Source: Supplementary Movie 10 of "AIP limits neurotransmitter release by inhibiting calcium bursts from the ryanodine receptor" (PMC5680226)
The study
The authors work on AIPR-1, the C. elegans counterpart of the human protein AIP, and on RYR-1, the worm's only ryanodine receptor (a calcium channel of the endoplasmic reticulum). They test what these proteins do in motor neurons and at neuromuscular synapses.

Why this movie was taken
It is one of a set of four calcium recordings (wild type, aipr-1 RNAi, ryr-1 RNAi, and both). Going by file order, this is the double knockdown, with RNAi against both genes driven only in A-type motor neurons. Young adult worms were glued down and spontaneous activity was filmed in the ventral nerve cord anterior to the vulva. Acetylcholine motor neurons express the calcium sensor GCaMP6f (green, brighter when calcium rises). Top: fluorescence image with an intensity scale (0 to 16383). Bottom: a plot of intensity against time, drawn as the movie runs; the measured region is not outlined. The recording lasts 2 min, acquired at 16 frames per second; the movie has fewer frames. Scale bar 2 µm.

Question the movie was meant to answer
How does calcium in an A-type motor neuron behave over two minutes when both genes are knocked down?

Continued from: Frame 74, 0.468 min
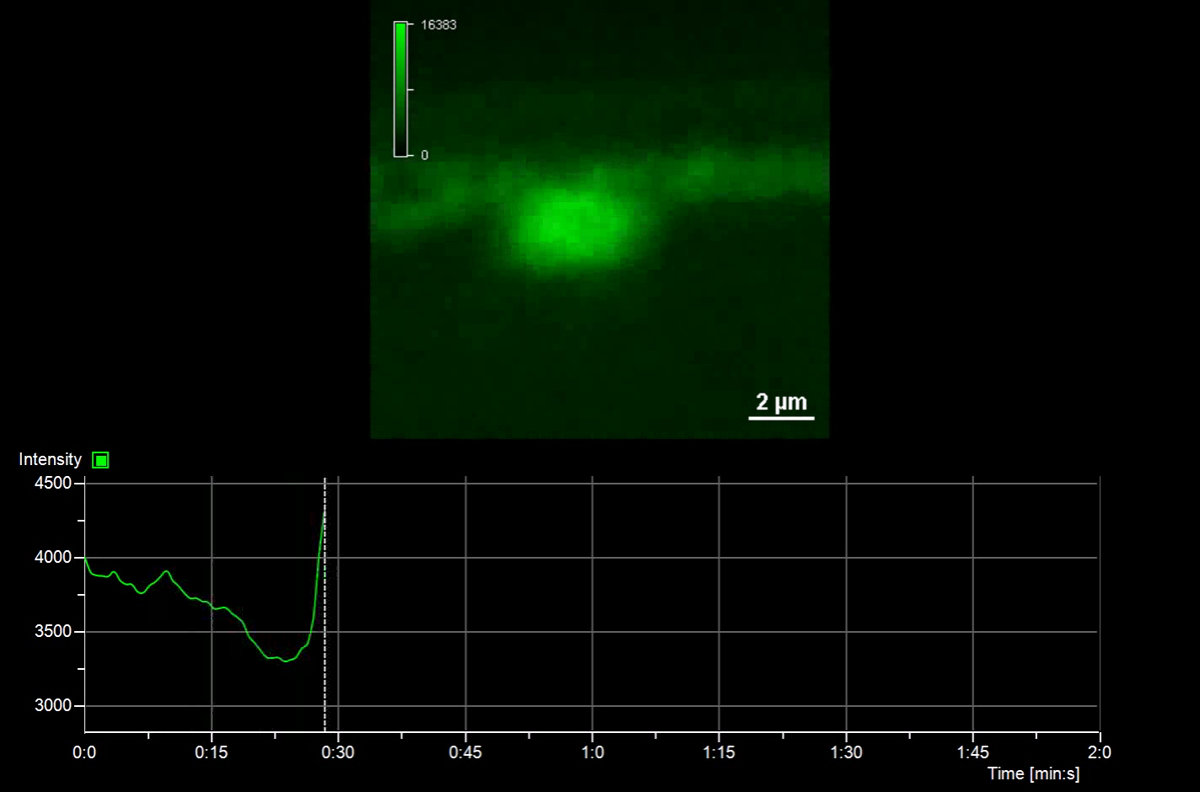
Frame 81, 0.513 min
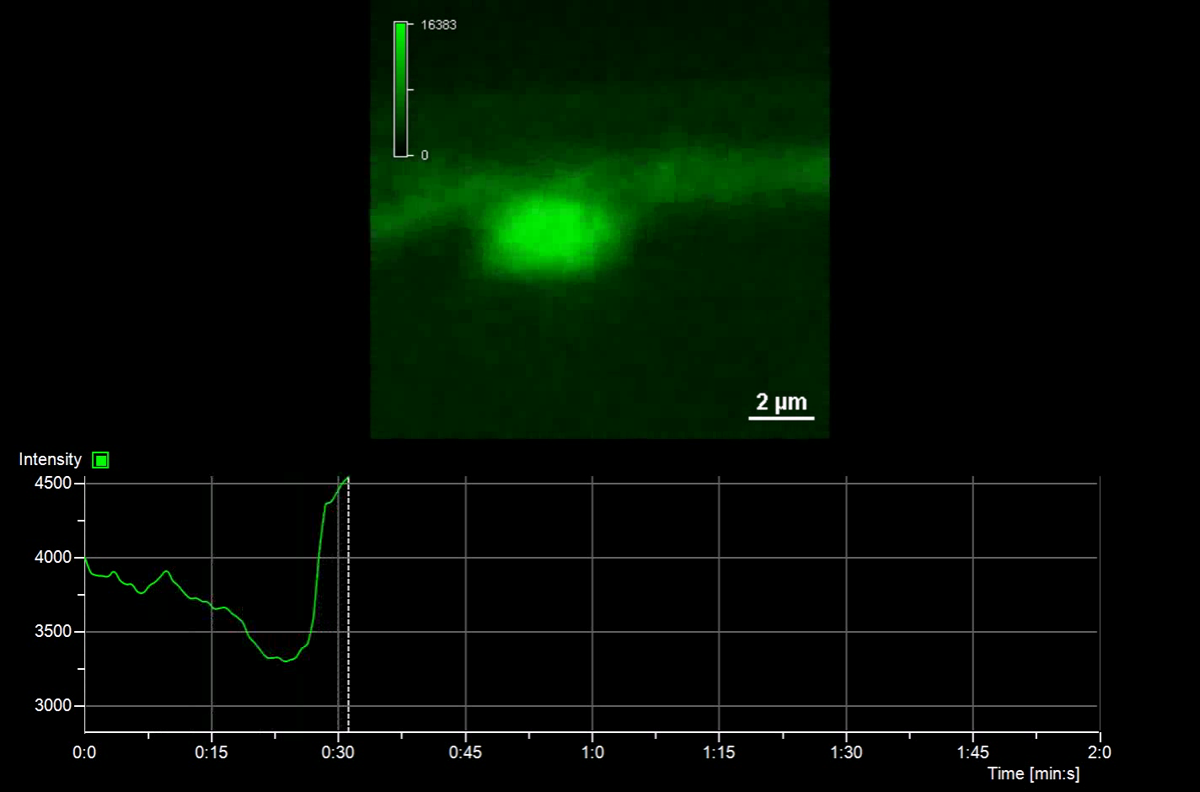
The neuron is holding its calcium high and adding to it slowly, which strengthens the case for a real transient. The steep GCaMP6f rise breaks off near 4370 at about 28.5 s and almost levels for half a second. The signal then climbs some seven times more slowly to about 4530, 37% above the floor and 13% above the start. Because that reading includes background, the soma's own gain is larger: above local background it is now nearly twice as bright as at the floor, and about 11% brighter than at the start.

Most of this second climb comes while the soma shifts by only about a third of a micrometre. The neurites hold the high level they have reached, one side gaining up to a tenth and the other almost nothing. Soma and neurites both staying well above the start is hard to explain by refocusing alone, so calcium explains it better. Only in the last half second does the soma slide another 0.4 µm or so along the cord, its edges tightening, which may add a little.

Calcium entry probably still exceeds pumping in the soma, as sustained, graded depolarisation would produce; in other work, command interneurons such as AVA can drive A-type neurons this way. Residual RYR-1 could amplify the slow phase, but the two-step shape does not identify the source. Clearance has not begun.

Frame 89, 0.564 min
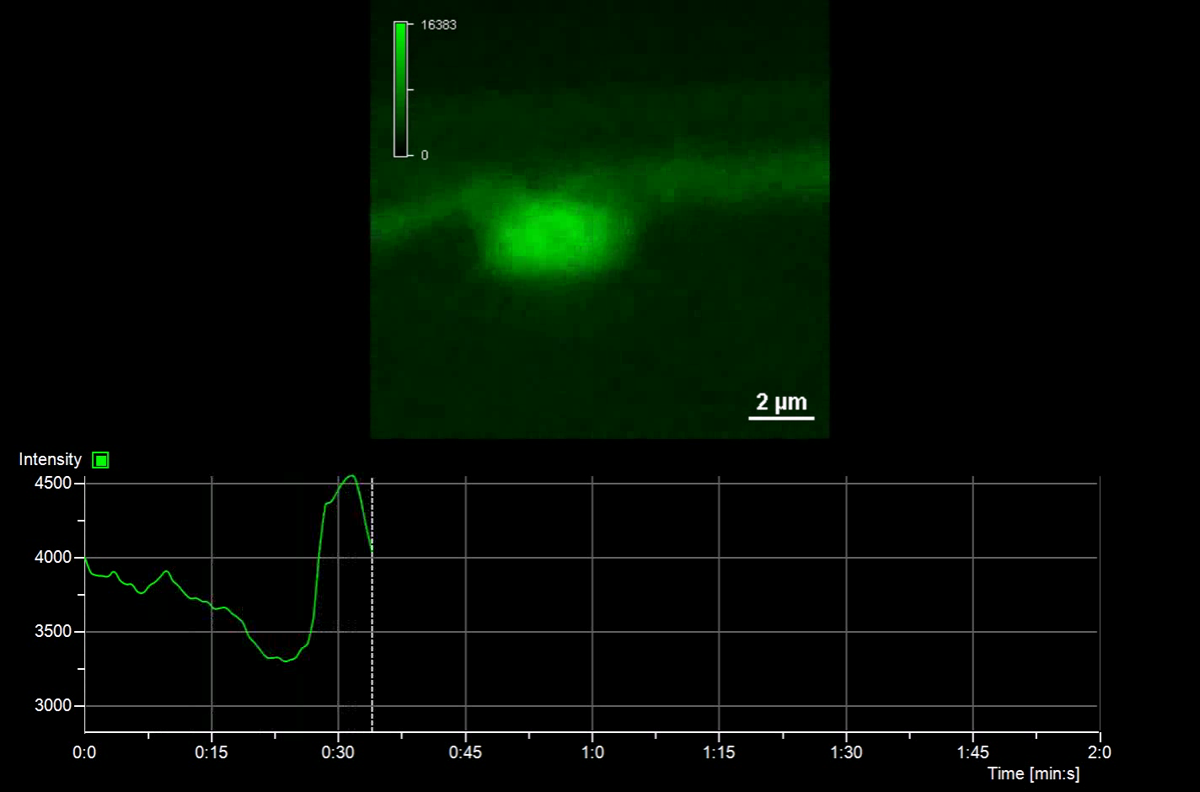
The neuron has passed its peak and is now clearing calcium. Its GCaMP6f signal rounds off near 4550 at about 31.5 s, then falls almost straight to about 4050 by 34 s, giving back some 40% of its rise from the floor.

The soma dims by about 13% above background while staying nearly in place with its outline largely intact, the decay I said would favour a real transient. The neurites on both sides dim with it, by a fifth or more, so soma and cord processes have risen together and are now falling together. That suits one bout of electrical activity reaching the whole cell, and perhaps its cholinergic neighbours, ending everywhere at about the same time. A slightly darker centre shows through the soma as it dims, probably the nucleus, where this sensor is usually sparse. A small tilt may still add to the loss.

Drive has probably weakened and voltage-gated channels closed, letting plasma-membrane pumps, exchangers and the endoplasmic reticulum's SERCA pump outpace entry. The fall takes seconds, longer than GCaMP6f's own off-rate in other neurons, so clearance or lingering entry probably sets the pace. Prompt termination gives no sign of prolonged store release, but one decay cannot assign that to RYR-1 knockdown.

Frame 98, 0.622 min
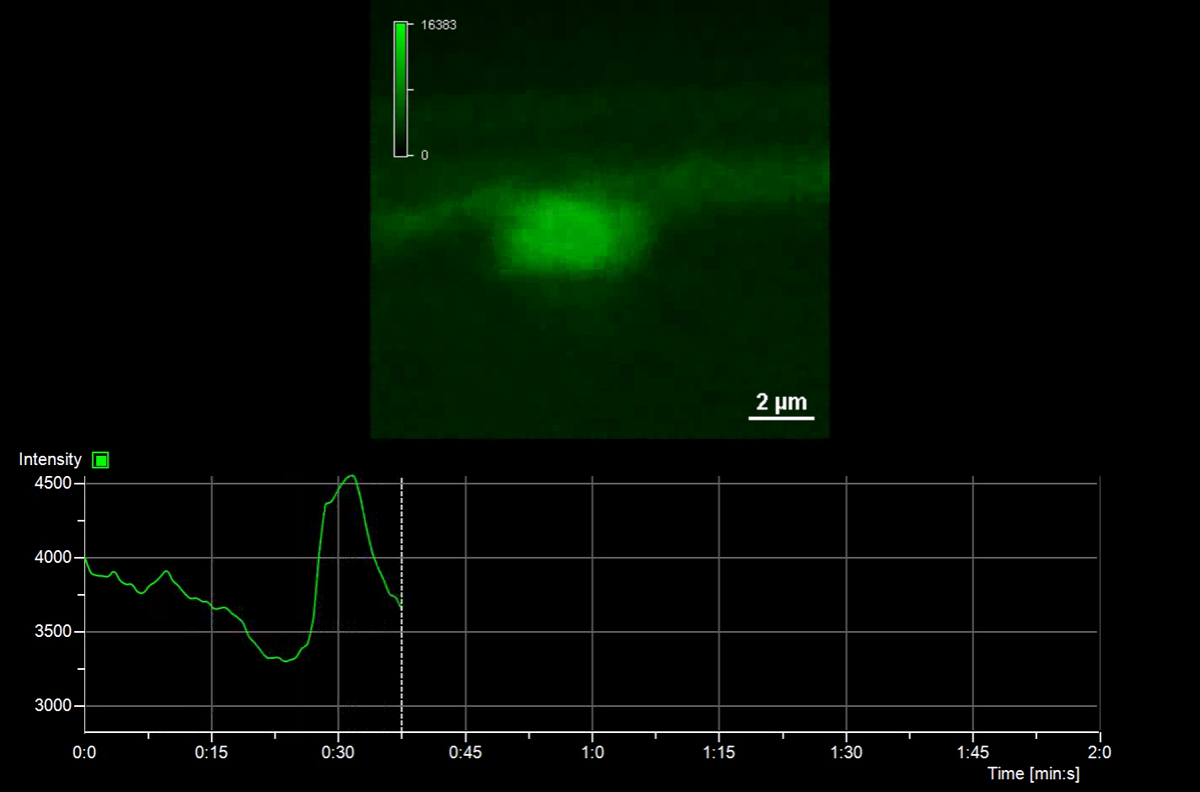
The neuron is still clearing calcium, but more slowly as the excess shrinks. Its GCaMP6f signal falls from about 4050 at 34 s to 3660 by 37.5 s, so roughly 70% of the rise has gone. The descent has eased from nearly 200 units per second to about 110, with a flicker of a shoulder near 36.5 s too small to call new entry.

Slowing like this is expected when plasma-membrane pumps and SERCA work on a falling load. A prolonged leak from the endoplasmic reticulum might instead hold calcium on a plateau, and none appears, though this cannot be credited to loss of RYR-1.

The soma dims by about 20% above background while sliding only about half a micrometre along the cord, and the neurites fade by a similar fraction on both sides. Shared decay after a shared rise suits calcium clearing from soma and processes together. The darker centre blurs, so a small focus loss, which would dim both, may contribute. Because the 24 s floor was probably lowered by defocus, the cell may already be near its quiet level of 15 to 17 s.

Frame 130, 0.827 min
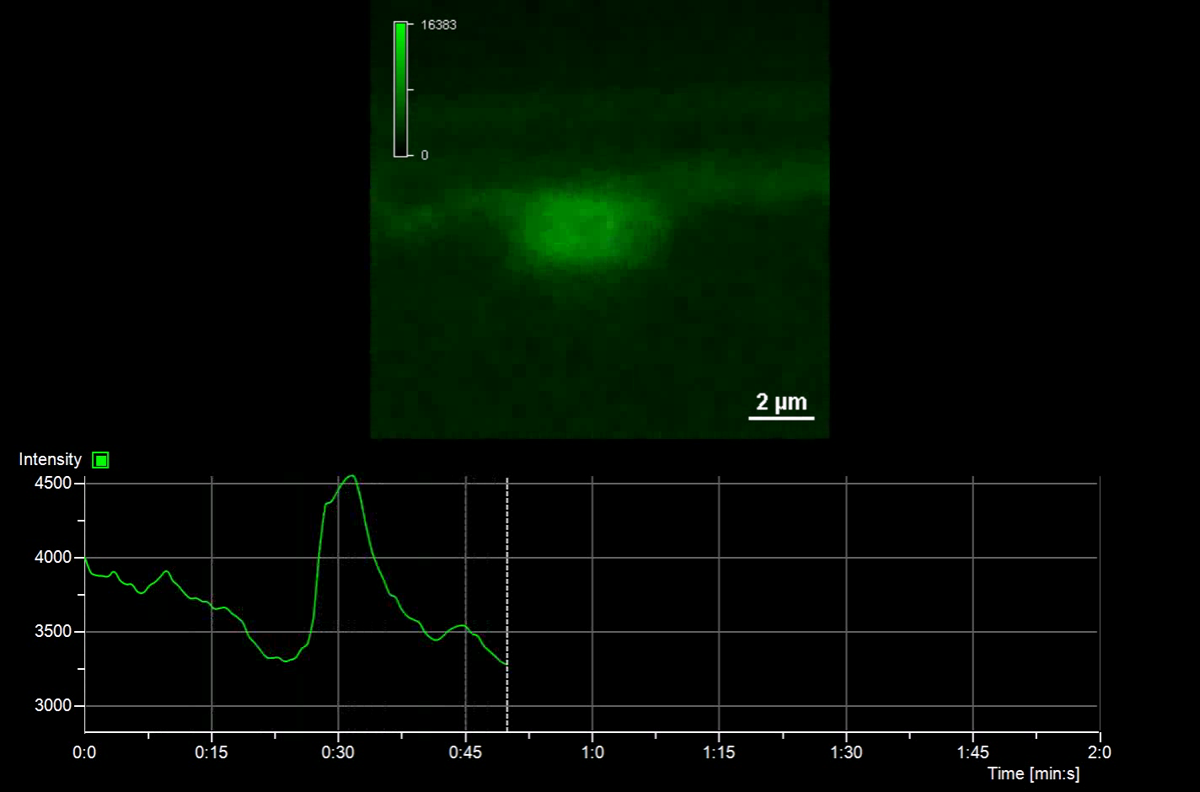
The neuron finishes clearing its transient and goes quiet again, with only a faint swell on the way down. Its GCaMP6f signal falls from about 3660 to 3440 by 41.5 s at roughly half the earlier rate, lifts about 3% to 3540 near 45 s, then sinks to about 3280 by 50 s, level with the 24 s floor.

The swell resembles the one near 10 s in size and slowness, so it could be a weak burst of calcium entry or residual store release that pumps soon overtake, but a slight focus shift could also produce it. It appears in the soma with almost no gain in the neurites, unlike the large transient.

The return to about 3300 corrects my last note: the cell had not yet settled, and the 24 s floor may lie nearer true rest than I assumed. Bleaching may also have lowered the baseline. The soma slides about half a micrometre along the cord, its darker centre reappears and the neurites fade on both sides by about a fifth to a quarter, much as the soma does. Continued clearance would give that shared fading, though focus may contribute too. One large transient in 50 s shows that activity survives the knockdown, not whether it is reduced.

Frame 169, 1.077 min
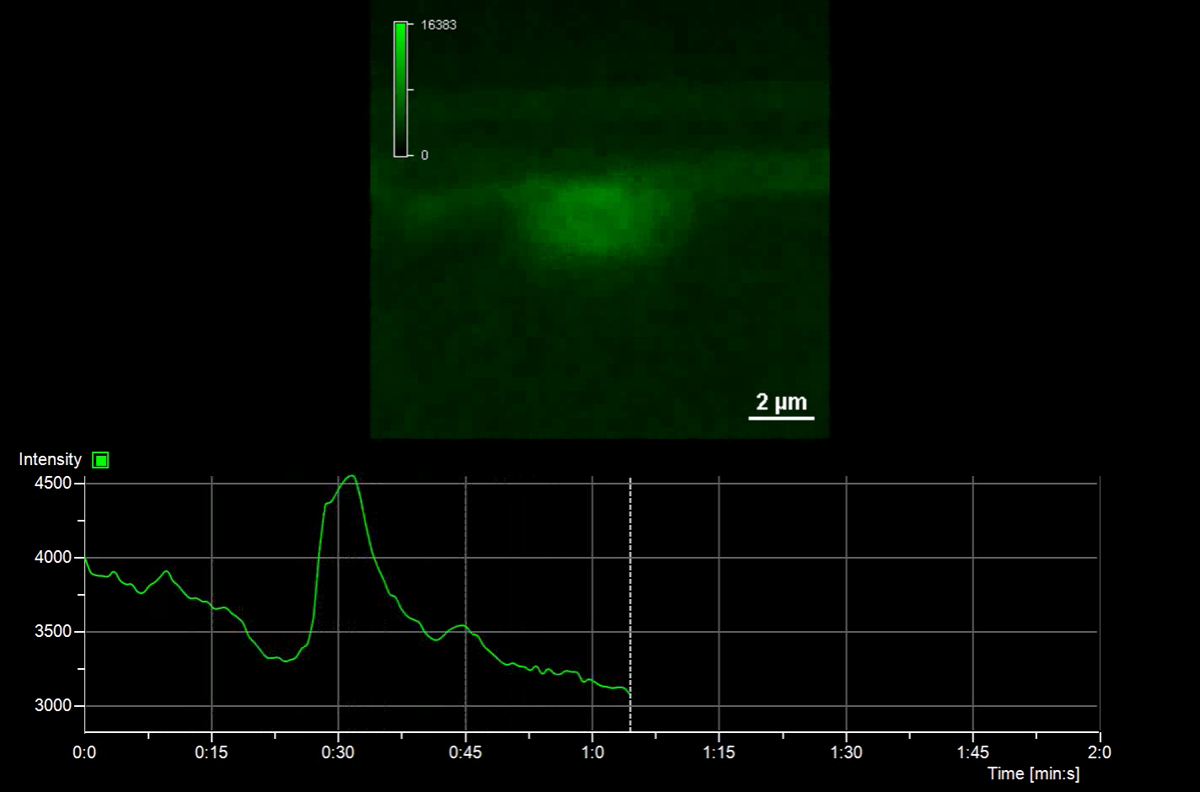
The neuron stays quiet for the next 14 s, with no calcium transient and no swell like those near 10 and 45 s. Its GCaMP6f signal slips from about 3280 to 3080, roughly 6%, at about a quarter of the rate just before. The ripples of around 1% and a small step down near 59 s are too slight to call calcium events.

Most of the transient's calcium has probably been cleared, leaving pumps balancing a small resting leak. The soma and neurites fade together, which suits gradual sensor bleaching, and the slope is gentler than in the first 20 s, as bleaching should be. A slow fall in resting calcium or a slight focus loss as the soma drifts about half a micrometre could add to it.

Falling below 3300 corrects my last note: the 24 s floor was not a stable resting level, so amplitudes measured from it are only approximate. This silence shows little calcium entry or release now, but normal pauses between bouts could look the same.

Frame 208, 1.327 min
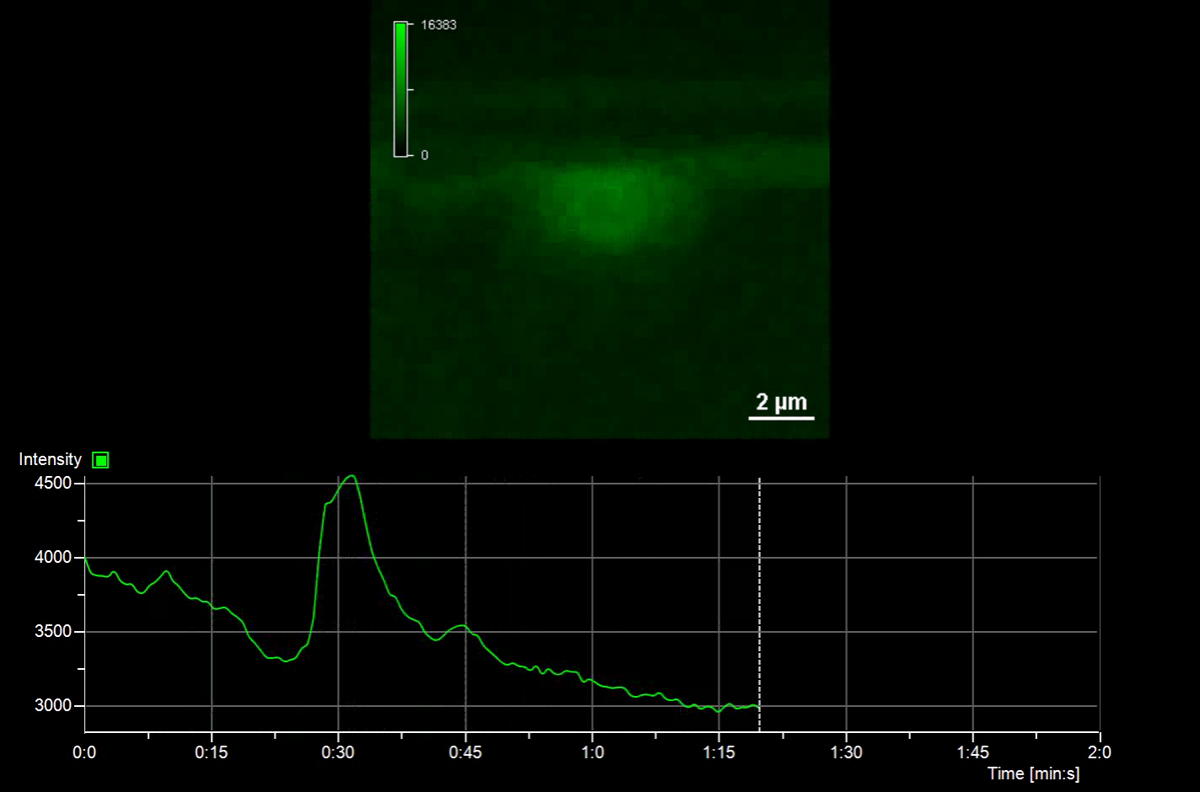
The neuron stays quiet and its signal now levels off, probably because calcium entry and removal have come close to balance. GCaMP6f slips another 3% or so, from about 3080 to 2990, but nearly all of that loss comes before 72 s. For the last eight seconds it hovers between about 2960 and 3000, with a dip near 75 s and ripples too small to be calcium events.

At rest, a small leak through the plasma membrane and from the endoplasmic reticulum would be matched by membrane pumps and SERCA. The levelling slightly weakens bleaching as the whole cause of the earlier decline, though bleaching also slows with time and could be masked here. The soma drifts about 0.6 µm, along and across the cord, so a small focus change could offset a continuing fall.

No second transient has followed in the 48 s since the peak. The double knockdown thus leaves this cell capable of firing, but whether such long silence is unusual needs the companion recordings.

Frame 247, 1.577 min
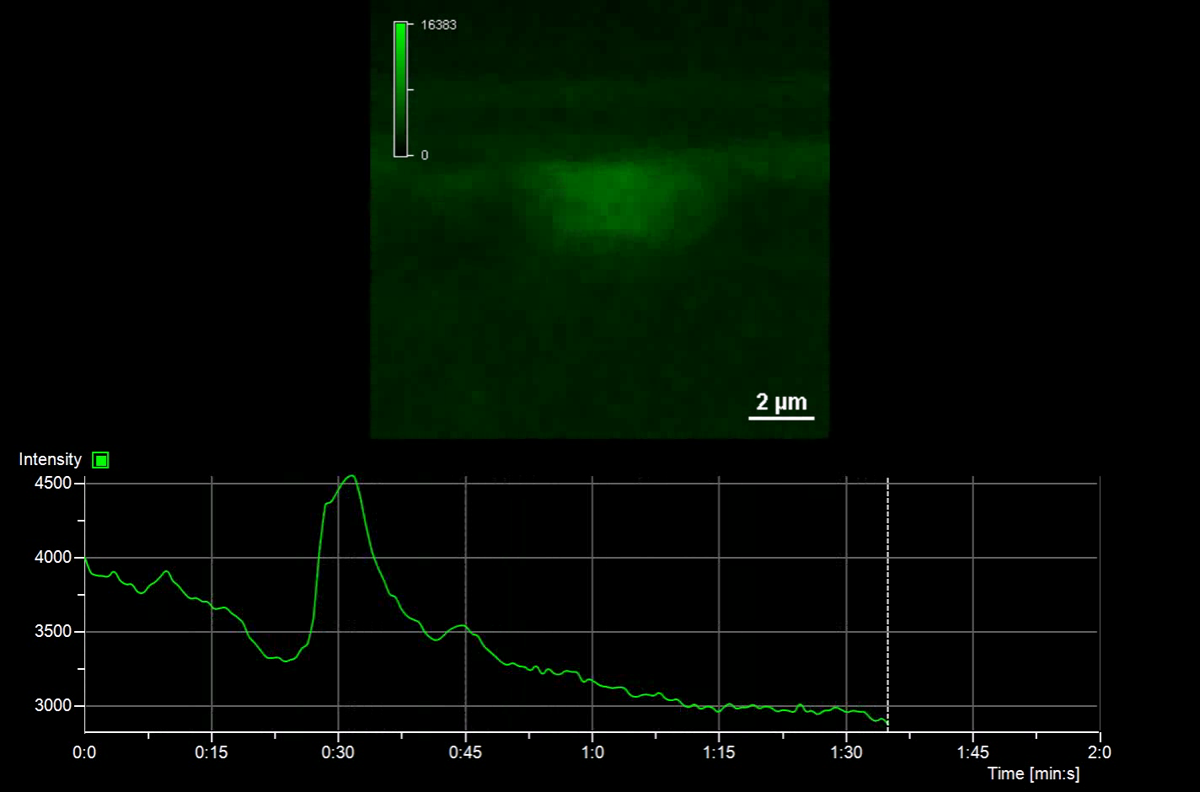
The neuron remains quiet, and the balance between calcium entry and removal largely holds for another 12 s. Its GCaMP6f signal stays between about 2950 and 3000 until roughly 92 s, with a brief 1 to 2% bump near 85 s that is too small to count as store release or a burst of voltage-gated entry.

The signal then slips about 2%, to near 2890 by 94 s. With no transient beforehand, there was no obvious calcium load to clear. The soma now has a flatter lower edge, and the neurites beside it have faded too, so the cord has probably tilted or shifted slightly in depth, although a small fall in resting calcium is possible.

About 63 s have passed since the peak without a second transient. The cell is clearly not generating frequent large calcium events, but one neuron cannot show whether the missing RYR-1, the missing AIPR-1 or simply low synaptic drive keeps it silent.

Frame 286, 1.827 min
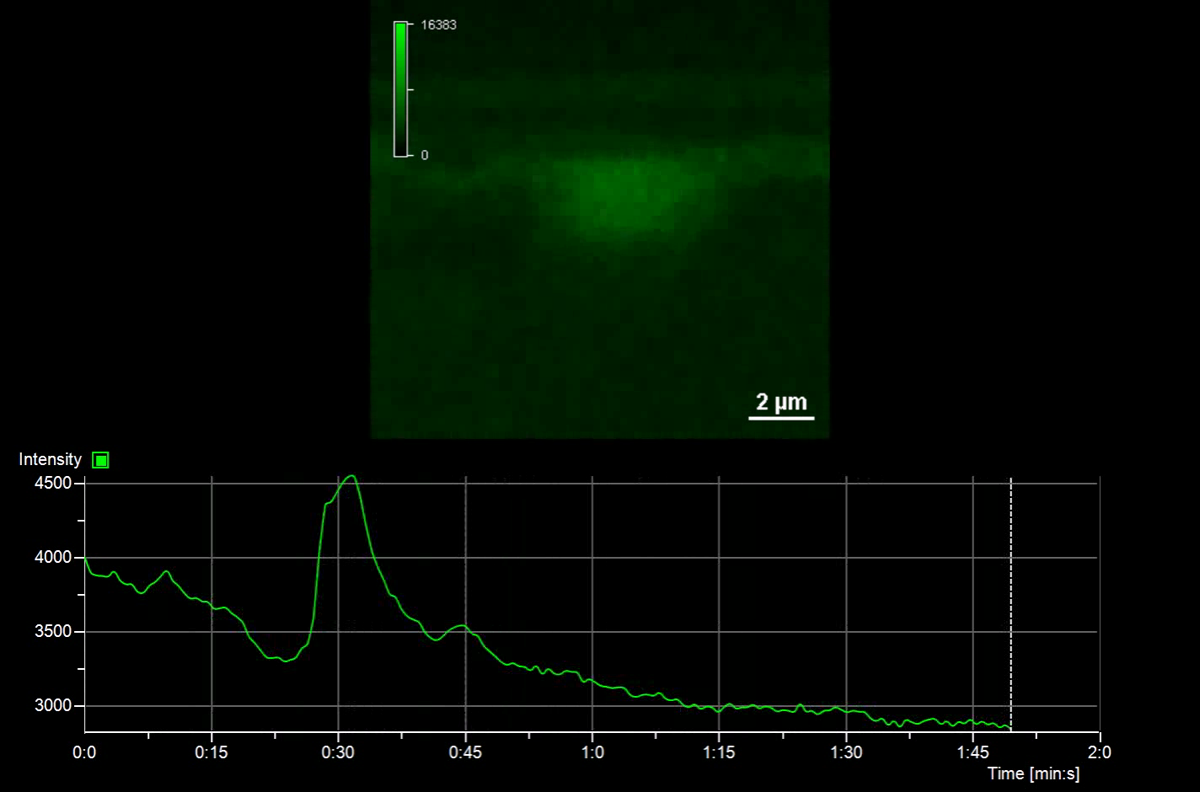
The neuron stays at rest for another 15 s, with calcium entry and removal again close to balance at a slightly lower reading. After the slip that ended near 95 s, its GCaMP6f signal mostly hovers between about 2860 and 2900, ending near 2850. The ripples of around 1% are no larger than the trace's usual flicker, so they give no evidence of voltage-gated bursts or store release.

The earlier 2% step has not reversed, although the soma's flattened lower edge has rounded again. That slightly weakens the tilt I offered as its cause, leaving a small lasting depth change, bleaching or slightly lower resting calcium.

The neuron has now gone about 78 s since its peak without another transient. Residual RYR-1 evidently produces no large spontaneous somatic release here, but smaller events or release confined to neurites could be missed, and low synaptic drive could explain the silence equally well.

